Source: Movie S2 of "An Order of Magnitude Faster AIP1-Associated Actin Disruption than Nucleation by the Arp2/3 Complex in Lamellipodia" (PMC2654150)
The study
The authors use fluorescent single-molecule speckle microscopy in live XTC cells (Xenopus fibroblasts) to study how AIP1 (actin interacting protein 1), a protein that works with cofilin on actin filaments, behaves in lamellipodia, the thin actin-rich sheets at the cell edge.

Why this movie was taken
It is part of the basic description of the AIP1 probe. The cell expresses a low level of Xenopus AIP1 tagged with EGFP, so that single molecules can be imaged. In this method, a probe held still on a cell structure shows as a discrete spot (speckle), while freely diffusing probe gives blurred background. One greyscale panel shows AIP1-EGFP fluorescence near the cell edge; actin itself is not labelled. Cells were spread on poly-L-lysine-coated glass without serum and imaged at 21–23°C with a 100× objective. No drug treatment is mentioned for this movie. Frames are 500 ms apart; the printed clock, in seconds, runs from 0 to 19.516. Scale bar 5 µm.

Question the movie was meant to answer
Where do AIP1-EGFP speckles appear in the cell, how long do they last, and do they move?

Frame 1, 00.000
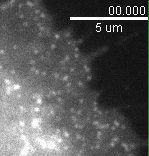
A fibroblast holds its thin edge, the lamellipodium, forward with a branched actin network that polymerises at the membrane, flows back toward the cell body and is dismantled along the way. Cofilin binds and severs ageing, ADP-rich filaments. In biochemical work, AIP1 acts on cofilin-decorated filaments, promoting their severing and disassembly and, in some assays, capping the new barbed ends, so that monomers return to the pool. Here a trace of AIP1-EGFP tests where that machinery engages actin: a molecule held on a structure should give a speckle, and its lifetime and drift should report how long it stays bound and whether it rides the network flow.

At time zero, AIP1 is already engaged at many sites: dim, discrete speckles are scattered across the sheet, from within a micron of the membrane to several microns inside, rather than confined to a rear zone. The haze between them is probably freely diffusing probe. It brightens toward the cell body, where the thicker cytoplasm holds more of it. Larger, brighter clusters there are probably many molecules together, perhaps on denser actin structures or vesicles; without an actin label I cannot tell. A thin process, a filopodium or retraction fibre, projects beyond the edge with faint signal. One frame cannot yet show binding times or motion.

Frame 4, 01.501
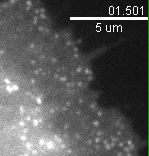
AIP1 is exchanging rapidly on a lamellipodium whose edge has barely moved. Within 1.5 s, many speckles in the sheet vanish and others appear at sites that were empty, both near the membrane and a few microns behind it. Bleaching could explain some losses, but not the arrivals, so free AIP1 must be docking from the cytoplasm, probably onto cofilin-bearing filaments. A minority stay through the whole interval, including a pair just behind the membrane at the base of the thin process, so binding times vary from under about a second to longer than 1.5 s.

The persistent speckles barely shift. In XTC lamellipodia, actin typically flows rearward at tens of nanometres per second, which would carry a bound molecule only about 0.1 µm in this time, so AIP1 could still be riding the network.

Toward the cell body, some clusters shrink or dim while others persist. The haze there also fades, so bleaching probably contributes alongside unbinding.

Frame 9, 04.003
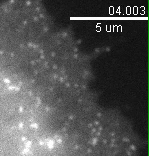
AIP1 keeps turning over while the edge stays almost still, and it now docks on the thin process too. A speckle settles about halfway along the process near 3.0 s and stays in place for about a second, and a second joins it closer to the membrane by 4.0 s. Holding still argues for binding rather than diffusion, probably to actin in the process.

Binding times spread further. The bright speckles on the bulge below the process fade away, while a patch in the lower lobe gains several new ones. Three speckles beside the base of the process remain for the full 2.5 s. About a third of the speckles in the sheet persist like this, and on average they drift inward at roughly 10 nm/s. Single displacements are near the measurement limit, but the shared direction is what slow retrograde flow would give if AIP1 rides on actin.

Toward the cell body, one bright cluster dims sharply after 2.0 s while a neighbour persists, so they lose AIP1 independently. The haze keeps falling slowly both there and in the sheet, as gradual bleaching of the mobile pool would produce.

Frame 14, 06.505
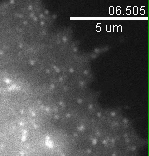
AIP1 keeps exchanging across the sheet, with binding times now spanning from under a second to several seconds. On the thin process, the outer speckle releases between 4.5 and 5.0 s while the inner one holds its place for the full 2.5 s, and another docks near the base by 6.5 s. Of the three speckles beside the process, only one remains. It has been present in every frame since time zero, so a single molecule may have stayed 6.5 s, unless another replaced it at the same site.

In the bulge below the process, two AIP1 speckles clear from 4.5 s are still there at 6.5 s, shifted by no more than about 0.05 µm. Averaged over the speckles that persist, the slow inward drift continues at about 10 nm/s, so AIP1 is probably moving with a slow network. In the lower lobe the earlier group largely disperses as new speckles dock closer to the membrane.

Nearer the cell body, AIP1 briefly outlines a curved structure about 1 µm long at 4.5 s, perhaps an actin bundle or a membrane tubule, and a large cluster swells, then shrinks. A second, elongated cluster appears beside it by 5.5 s and stays.

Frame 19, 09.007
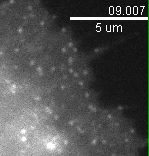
AIP1 keeps binding and releasing across the sheet while the membrane beside it hardly moves. Around 8.0 s, new molecules dock within about 1 µm of the membrane, just inside the process, and several are still there at 9.0 s. By contrast, a bright speckle deeper in the bulge lasts only one frame, near 7.5 s. The newly docked group probably marks filaments already decorated with cofilin close to the edge, though cofilin is not imaged.

On the process, the speckle near the base lets go by 8.0 s; its outer neighbour holds throughout. Several speckles in the sheet also survive all 2.5 s, moving about 0.05 µm or less. If they ride on actin, local flow is about 20 nm/s or slower.

In the lower lobe, AIP1 gathers at many sites by 7.5 s, then thins out. Another molecule docks on a small spike there at 8.5 s. Nearer the cell body, the large cluster dims at 8.0 s and recovers, which suggests exchange or focus change rather than bleaching alone.

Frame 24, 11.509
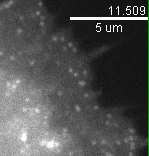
AIP1 still exchanges at most sites, but a subset of molecules holds on just behind a nearly stationary membrane. Below the base of the process, a group of four stays for the full 2.5 s, as does a pair above it. The pair is older than this interval: one speckle has been there since 8.0 s, and the other in every frame since time zero, an apparent stay of about 11.5 s. Over 2.5 s each moves 0.05 µm or less, but persistent speckles across the sheet share a slow inward drift of about 10 nm/s, so AIP1 is probably carried by slowly flowing actin. Two neighbours of the upper pair release by 10.0 s.

On the process, the long-held speckle disappears by 10.0 s. The smooth streak there, strong at 11.0 s, is probably mobile AIP1 inside the process, although better focus could also brighten it. The molecule that docked on the small spike at 8.5 s stays until about 10.5 s.

In the lower lobe, AIP1 builds up along the margin from 10.0 s, forming a row by 11.5 s, so binding sites are available close to the edge. Nearer the cell body, the upper of two adjacent clusters fades while the lower persists.

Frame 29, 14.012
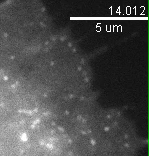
AIP1 keeps exchanging behind a nearly still membrane, yet neighbouring sites hold it for very different times. Just above the base of the thin process, four speckles remain for the full 2.5 s, shifting by only a few hundredths of a micron. Their motion is slow rather than absent: the lowest, present since time zero, has crept about 0.13 µm inward over 14 s, and the one above it about 0.06 µm in 6 s, both near 10 nm/s. AIP1 riding slow actin explains this better than a site fixed to the substrate. Below the base, the earlier long-lived group turns over: two speckles release by 12.5 s and two more by 13.5 s, while two new ones dock slightly closer to the membrane at 12.5 s and stay to 14.0 s. Fresh arrivals replace losses, so bleaching alone cannot explain this.

The marginal row in the lower lobe thins after 12.5 s. The signal in the process fades by 13.0 s and partly returns, as mobile AIP1 or focus changes could produce.

Nearer the cell body, separate spots at 13.5 s become a line about 1 µm long and a shorter oblique one at 14.0 s. AIP1 probably populates neighbouring sites on an actin bundle, though a membrane tubule remains possible.

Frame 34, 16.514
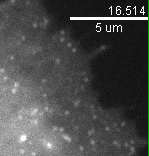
AIP1 keeps exchanging throughout the sheet, but a few molecules stay bound well inside it as well as at its margin. The two lowest of the four speckles above the base of the thin process are still there. The upper of this pair has now been present for 8.5 s and the lower for 16.5 s, and each has drifted steadily inward, by about 0.1 and 0.15 µm since it was first seen. A steady spot that creeps in one direction suits a single molecule carried by slow actin, although replacement at the same filament cannot be excluded. Another, just behind the membrane below the base and present since 12.5 s, and one about 2 µm inward both last the full 2.5 s, shifting only about 0.03 µm.

Arrivals come in local bursts: speckles gather in the upper sheet at 14.5–15.0 s and in the lower sheet around 15.0–15.5 s, then thin out. On the process, one AIP1 molecule docks about 1.2 µm out at 15.0 s and holds still through 16.5 s, showing binding there beyond the diffuse streak.

Nearer the cell body, the line seen at 14.0 s breaks into spots by 14.5 s, while its outer end stays occupied until about 16.0 s. Its brief outline probably reflected short-lived occupancy of neighbouring sites, so it is weak evidence for a stable bundle.

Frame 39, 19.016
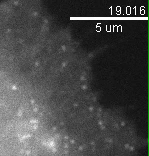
AIP1 clears from its most persistent sites near the process while new molecules dock elsewhere, so even long occupancy is reversible. Of the long-lived pair above the base, the lower speckle is last clear at 17.0 s and its neighbour at 17.5 s. The neighbour had been in place since 8.0 s and the lower one since time zero, giving apparent binding of about 9.5 s and at least 17 s. In reconstituted assays AIP1 can stay on cofilin-severed filament ends for 20 s or more (PMC4443854), so stays this long are plausible for one molecule, though filament ends are not visible here. Below the base, the speckle present since 12.5 s gives way near 18.0 s, and a new pair is established there by 18.5 s. Bleaching could explain individual losses, but not these arrivals.

In the lower lobe, one AIP1 speckle stays nearly fixed throughout, while another pair docks by 18.0 s and holds until 19.0 s. On the process, the discrete speckle blurs into a fading streak by 17.5 s, and another molecule appears at the base at 19.0 s.

Nearer the cell body, the brightest cluster spreads into several joined spots from 18.0 s, then dims into a short streak. This is too fast for the slow network flow inferred earlier, so it is probably AIP1 redistributing among neighbouring sites, or a deforming membrane compartment.

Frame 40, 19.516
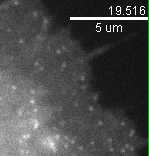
AIP1 is still exchanging between the cytoplasm and fixed sites, probably filaments, across the whole sheet, and a single half-second step is enough to release some molecules and dock others. Of the pair that docked below the base of the process by 18.5 s, the speckle nearer the process holds while its neighbour, closer to the membrane, nearly fades out. In the upper sheet, one speckle dims as another docks about 0.4 µm away, a jump far too large for the slow flow inferred earlier, so this is more likely a separate binding event. New molecules also settle near the margin of the lower lobe, beside speckles that have not moved.

On the process, the basal speckle is no longer distinct after one frame, and a smooth streak returns, probably mobile AIP1 or better focus. Nearer the cell body, spots merge into a hooked line while a streak splits into two, again suggesting rapid redistribution.

Overall, AIP1 binds throughout the lamellipodium, including close to the edge. Most stays are short, with half of new arrivals lost within about 1.5 s, but about one in ten lasts beyond 5 s and the longest about 17 s. Long-lived speckles drift inward at about 10 nm/s. The number bound at once falls by about half, from roughly 60 to 30, and arrivals slow too, probably because the fluorescent pool bleaches. That cofilin-decorated actin holds AIP1 is still an inference.

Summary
A lamellipodium must dismantle old actin as it builds new filaments at the membrane. Other work shows AIP1 helps cofilin do this. Here, AIP1 exchanged between a mobile pool and scattered, slowly drifting sites while the cell edge barely moved. At 0 s it already occupied sites from the margin to several microns inside. New molecules kept docking as others were lost: on the thin process at 3–4 s, within a micron of the membrane near 8 s, along the lower margin at 10–11.5 s, and in local bursts at 14.5–15.5 s. Most left within a couple of seconds, but a pair beside the process held far longer, for about 9.5 s and 17 s, until 17.0–17.5 s. Brighter clusters nearer the cell body changed shape between frames. The number of speckles in the sheet fell by about half, the rate of arrivals dropped and the haze dimmed, probably largely through bleaching. Cofilin-decorated actin is the likely binding partner, but neither protein was imaged.

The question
The movie answers this well, within the limits of bleaching and frame rate. Location is clear: AIP1 speckles occur throughout the lamellipodium, including close to the membrane, and occasionally on the thin process (0, 4.0, 16.5 and 19.0 s). Lifetimes are mostly short: among about 330 arrivals in the sheet, half were gone by about 1.5 s and about one in ten lasted beyond 5 s, with a maximum near 17 s. The 500 ms interval blurs the shortest stays, bleaching shortens the apparent long ones, and replacement at the same site could lengthen them. Movement is slow but directed: speckles tracked for about 4 s or more drift inward at about 10 nm/s, in the upper, middle and lower sheet alike, while the edge stays still. This fits AIP1 riding a slow retrograde flow. Most stays are too short to show it singly.

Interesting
First, AIP1 docked on the thin process several times; one speckle held from about 4 to 9.5 s and another from 15.0 to 16.5 s. It may act on bundled actin too, although fascin bundling slows cofilin action in vitro (PMC10949937). I am moderately sure AIP1 bound, but not that the process is a filopodium. Imaging it with actin and fascin markers would test this.

Second, most AIP1 leaves within seconds, yet a few molecules hold for ten seconds or more with steady brightness. The long-lived ones may sit on a different site, such as a severed filament end, but this is a guess. Their drift is slower than the 20–50 nm/s reported for actin over thin adhesions in XTC lamellipodia and close to the 10–20 nm/s over mature adhesions (PMC10733299). The drift is fairly certain, its link to actin is not. Dual-colour actin and AIP1 speckles would test this, and cofilin depletion would test whether binding needs cofilin.

Third, a bright cluster nearer the cell body occupied roughly the same place from 0 to 19.5 s while its outline changed, dimming strongly near 15 s and recovering. It could be a dense actin structure that continually exchanges AIP1, or a membrane compartment. I am unsure which. Actin and membrane co-labelling, plus photobleaching recovery, would help decide.

